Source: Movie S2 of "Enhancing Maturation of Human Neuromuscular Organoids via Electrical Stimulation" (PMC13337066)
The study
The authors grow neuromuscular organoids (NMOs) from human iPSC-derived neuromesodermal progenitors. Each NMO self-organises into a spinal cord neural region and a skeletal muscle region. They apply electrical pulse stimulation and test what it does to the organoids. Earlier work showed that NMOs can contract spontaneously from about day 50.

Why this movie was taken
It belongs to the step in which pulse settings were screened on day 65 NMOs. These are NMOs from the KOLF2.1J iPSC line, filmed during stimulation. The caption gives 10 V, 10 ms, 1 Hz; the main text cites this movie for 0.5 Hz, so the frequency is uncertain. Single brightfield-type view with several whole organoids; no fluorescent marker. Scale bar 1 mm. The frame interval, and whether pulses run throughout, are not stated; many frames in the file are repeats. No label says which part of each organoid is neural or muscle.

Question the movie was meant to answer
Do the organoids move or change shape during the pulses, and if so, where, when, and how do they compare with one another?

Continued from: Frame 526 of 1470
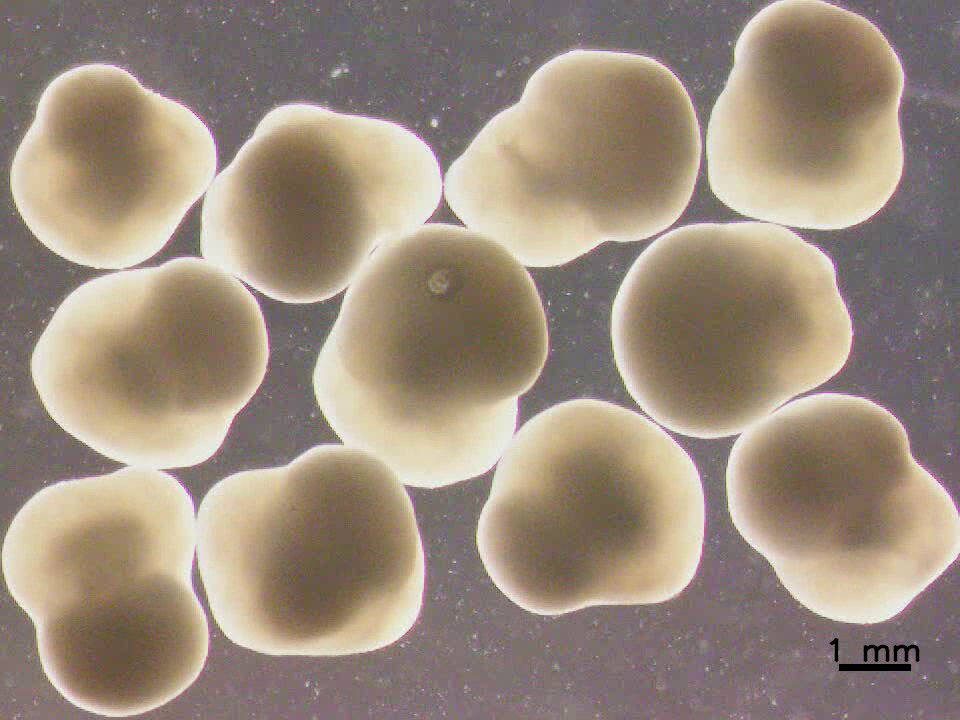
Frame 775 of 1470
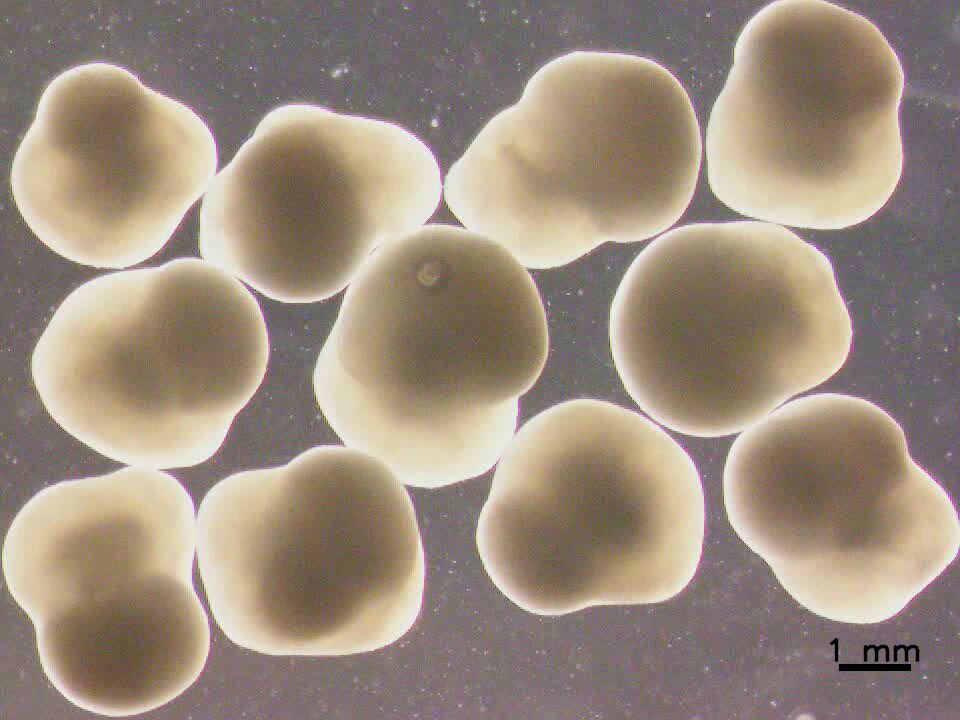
The organoids keep twitching together about every 24 frames, so roughly ten more contractions have come and gone without tearing or visible remodelling. Frame 775 catches the end of a relaxation, which makes the tissue look quiet; the movement of the organoid nearest the scale bar just before it belongs to one of these cycles.

The responses now diverge. In the upper central organoid most contractions have dropped by about a third in peak displacement, but three, peaking near frames 619, 667 and 764, climb back almost to the early size and last longer. This looks like a group of fibres that answered every pulse at first and is now recruited only intermittently, perhaps because excitation or neuromuscular transmission fails on most pulses; a spontaneous motor burst riding on the pulse is another possibility. The organoid nearest the scale bar makes a larger shift during the first of these, so the two may be mechanically coupled through the round organoid between them. Twitches also shrink in several others, while those of the central organoid do not.

The loose body over the central organoid drifts another 0.17 mm at its steady pace.

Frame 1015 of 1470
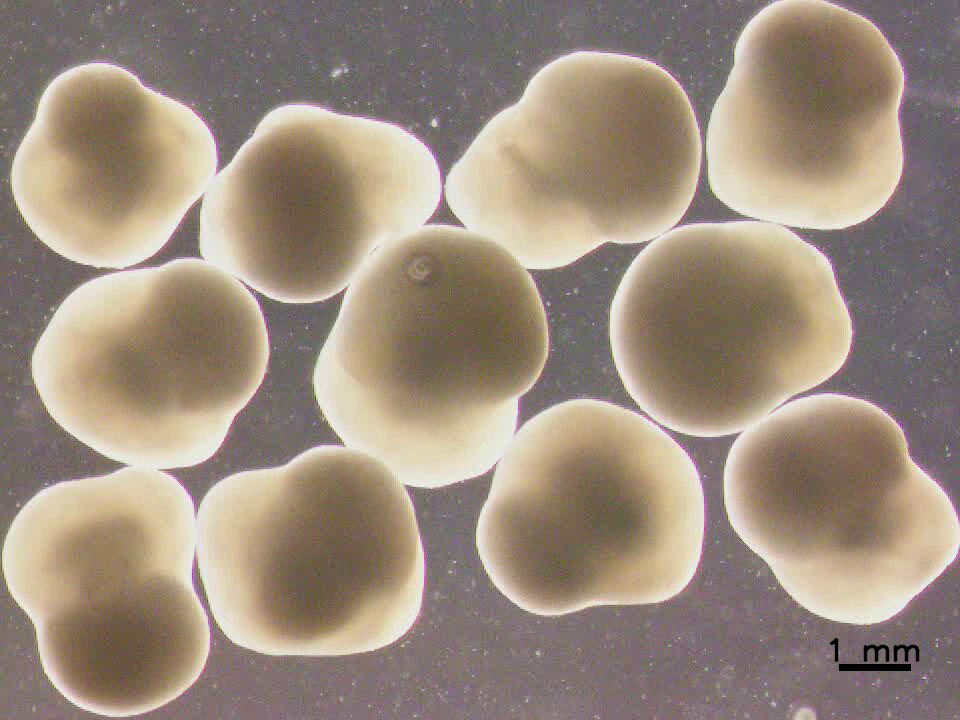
The organoids continue their shared twitching, about ten more contractions at the same spacing. This regularity, kept by all eleven with only sub-millimetre displacement, is more like an external clock than spontaneous activity in separate tissues. Frame 1015 again falls late in a relaxation.

Twitch size changes little over this stretch, so the earlier decline has largely levelled off. The upper central organoid gives one larger, longer contraction, peaking near frame 907, and the top-right organoid beside it moves slightly more in the same cycle; the two are close enough that a stronger pull in one could displace the other. The outward movement of the free side of the organoid nearest the scale bar also recurs in the beat, so it reflects the common drive plus its own contacts and not a separate rhythm.

The tissue still does not return to its outline from before the onset, but it keeps recovering to nearly the same trough, so the offset is stable and does not accumulate as a contracture would. The loose body over the central organoid drifts another 0.15 mm, without following the twitches.

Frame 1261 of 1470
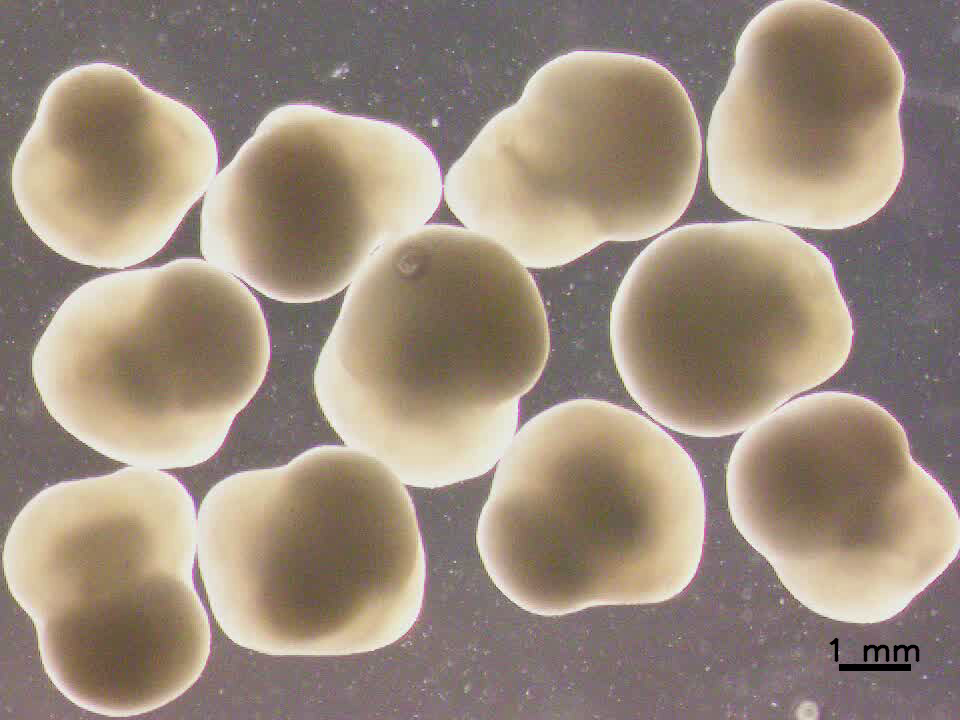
The organoids keep contracting together at the same interval, about ten more times, and frame 1261 falls at the very start of another contraction. The apparent reversals of the organoid nearest the scale bar are therefore mostly successive phases of this cycle, on top of a slow drift of about 0.01 mm, part of it a shift of the whole view.

Twitches stay small and fairly constant. The upper left of centre and central organoids still move almost as much per beat as at the start, while the top-right, round and lower central ones move roughly half as much or less. Organoids sharing one bath thus differ in how well they sustain their response, probably through muscle amount, fibre maturity or fatigue resistance, although a border that settles against a neighbour can also lose movement.

The upper central organoid twice produces a larger, longer contraction, peaking near frames 1103 and 1249, again beginning with an ordinary beat. The fibres behind these are therefore still able to contract, which argues that their usual absence reflects failure to be recruited more than damage. The loose body drifts another 0.17 mm at a steady pace.

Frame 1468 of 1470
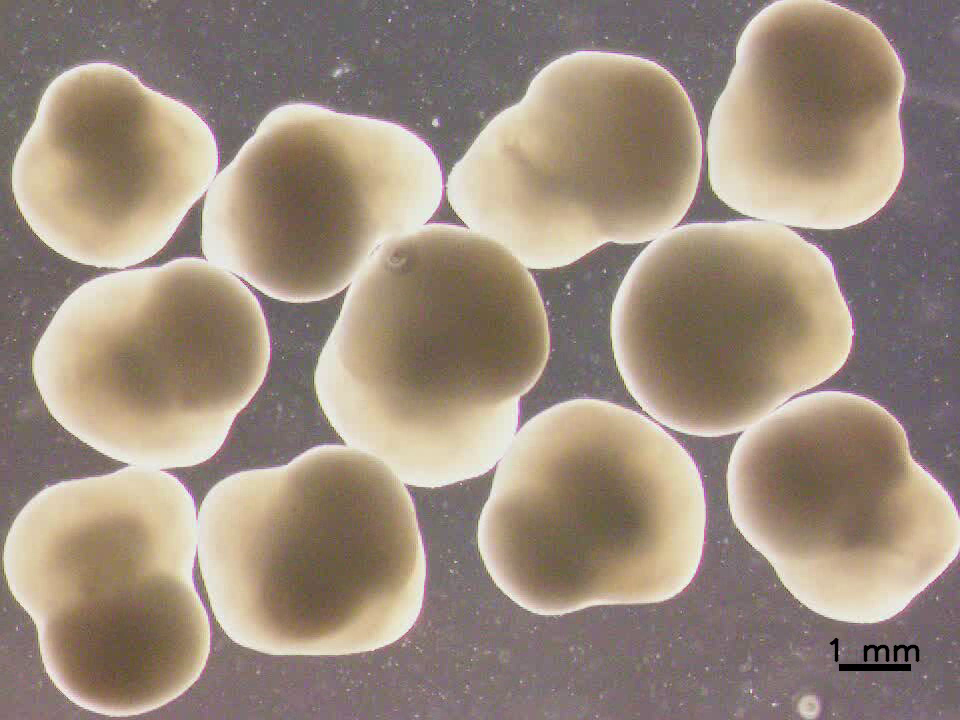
The organoids are still twitching together as the movie ends, with frame 1468 caught during relaxation from the fiftieth shared contraction since the onset. All eleven retain their lobes, waists and borders, so this amount of work has produced no visible tearing or progressive contracture.

Two departures from the beat appear. The upper central organoid makes one more large contraction near frame 1345. The upper-left organoid, which had only followed the beat, moves about 0.025 mm toward its neighbour near frame 1399 and returns within roughly two beats. No other organoid does this, so it looks like spontaneous or prolonged local activity added to the shared drive, though a slip at the contact point is possible.

The flatter crown of the upper central organoid persists, but the tissue is never given a pause in which to relax fully. Held tension from incompletely relaxed twitches and a new resting position therefore both remain possible. The loose body drifts another 0.16 mm.

Overall, all eleven organoids contract in step at a clock-like interval, which makes pulse-driven contraction the best reading. Whether each pulse acts through motor neurons or directly on fibres is not reported by this movement.

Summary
In neuromuscular organoids, motor neurons can excite muscle fibres, whose calcium release drives actomyosin shortening; pulses can also depolarise fibres directly. All eleven organoids are still until frame 268. By frame 271 all have moved, by up to about 0.04 mm, and by frame 283 the upper central organoid has moved about 0.06 mm and shortened by about 0.09 mm across one axis while widening across another.

From then on they contract together fifty times, about 24.2 frames apart, to the end of the movie. Each contraction rises within about 5 to 10 frames and relaxes over the rest of the cycle. Relaxation is incomplete when the next one starts, so the organoids oscillate about a displaced position, as in partly summed twitches. In most organoids the twitches shrink, mainly in the first third of the response. Lobes and borders remain intact, with no progressive contracture.

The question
Yes. The organoids move and change shape, synchronously and with clock-like timing, from frame 271 onward. Pulse marks are missing, but separate organoids would not share such a rhythm spontaneously. In labelled companion movies, movement begins when the stimulation label appears (day 30, Movie S3; curare, Movie S11), whereas an unpaced organoid of this line shows only four isolated contractions (Movie S18). Fixed debris stays put and a floating body shows no beat, so camera motion or a pulsing current is unlikely.

Responses are unequal. The upper central organoid moves most and the middle-left least. Some of the movement, especially beside the scale bar, is displacement by neighbours. If the pulses are 1 Hz, the file plays about 24 frames per second; at 0.5 Hz, about 12. The companions captioned as 1 Hz show a similar 24 to 29 frames per beat, which weakly favours 1 Hz.

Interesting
First, the initial step never reverses. Most organoids keep two thirds to nine tenths of their first displacement when the second twitch begins, so incomplete relaxation is a sufficient explanation. In isolated animal muscle, twitches sum in this way when stimuli outpace relaxation (PMC5358005). Some repositioning is also likely. Stopping the pulses while filming would separate them: summed tension should vanish, a new position should stay.

Second, endurance differs between neighbours. Per-beat movement falls by about half in the round, top-right and upper central organoids but hardly at all in the central one and the one upper left of centre. The upper central organoid drops around its twelfth beat, then gives seven larger, longer contractions at irregular intervals. Fibres recruited only intermittently would explain this; spontaneous motor bursts are the alternative. Calcium imaging of nerve and muscle regions with a pulse trace would tell.

Third, the route of activation is open. In Movie S11 twitches persist with little change after 10 nM curare, compatible with direct fibre activation. However, a related human nerve–muscle culture was blocked with 10 µM (PMC10730704), so the lower dose may leave transmission intact. A dose series, with blocked transmission confirmed independently, would settle it.

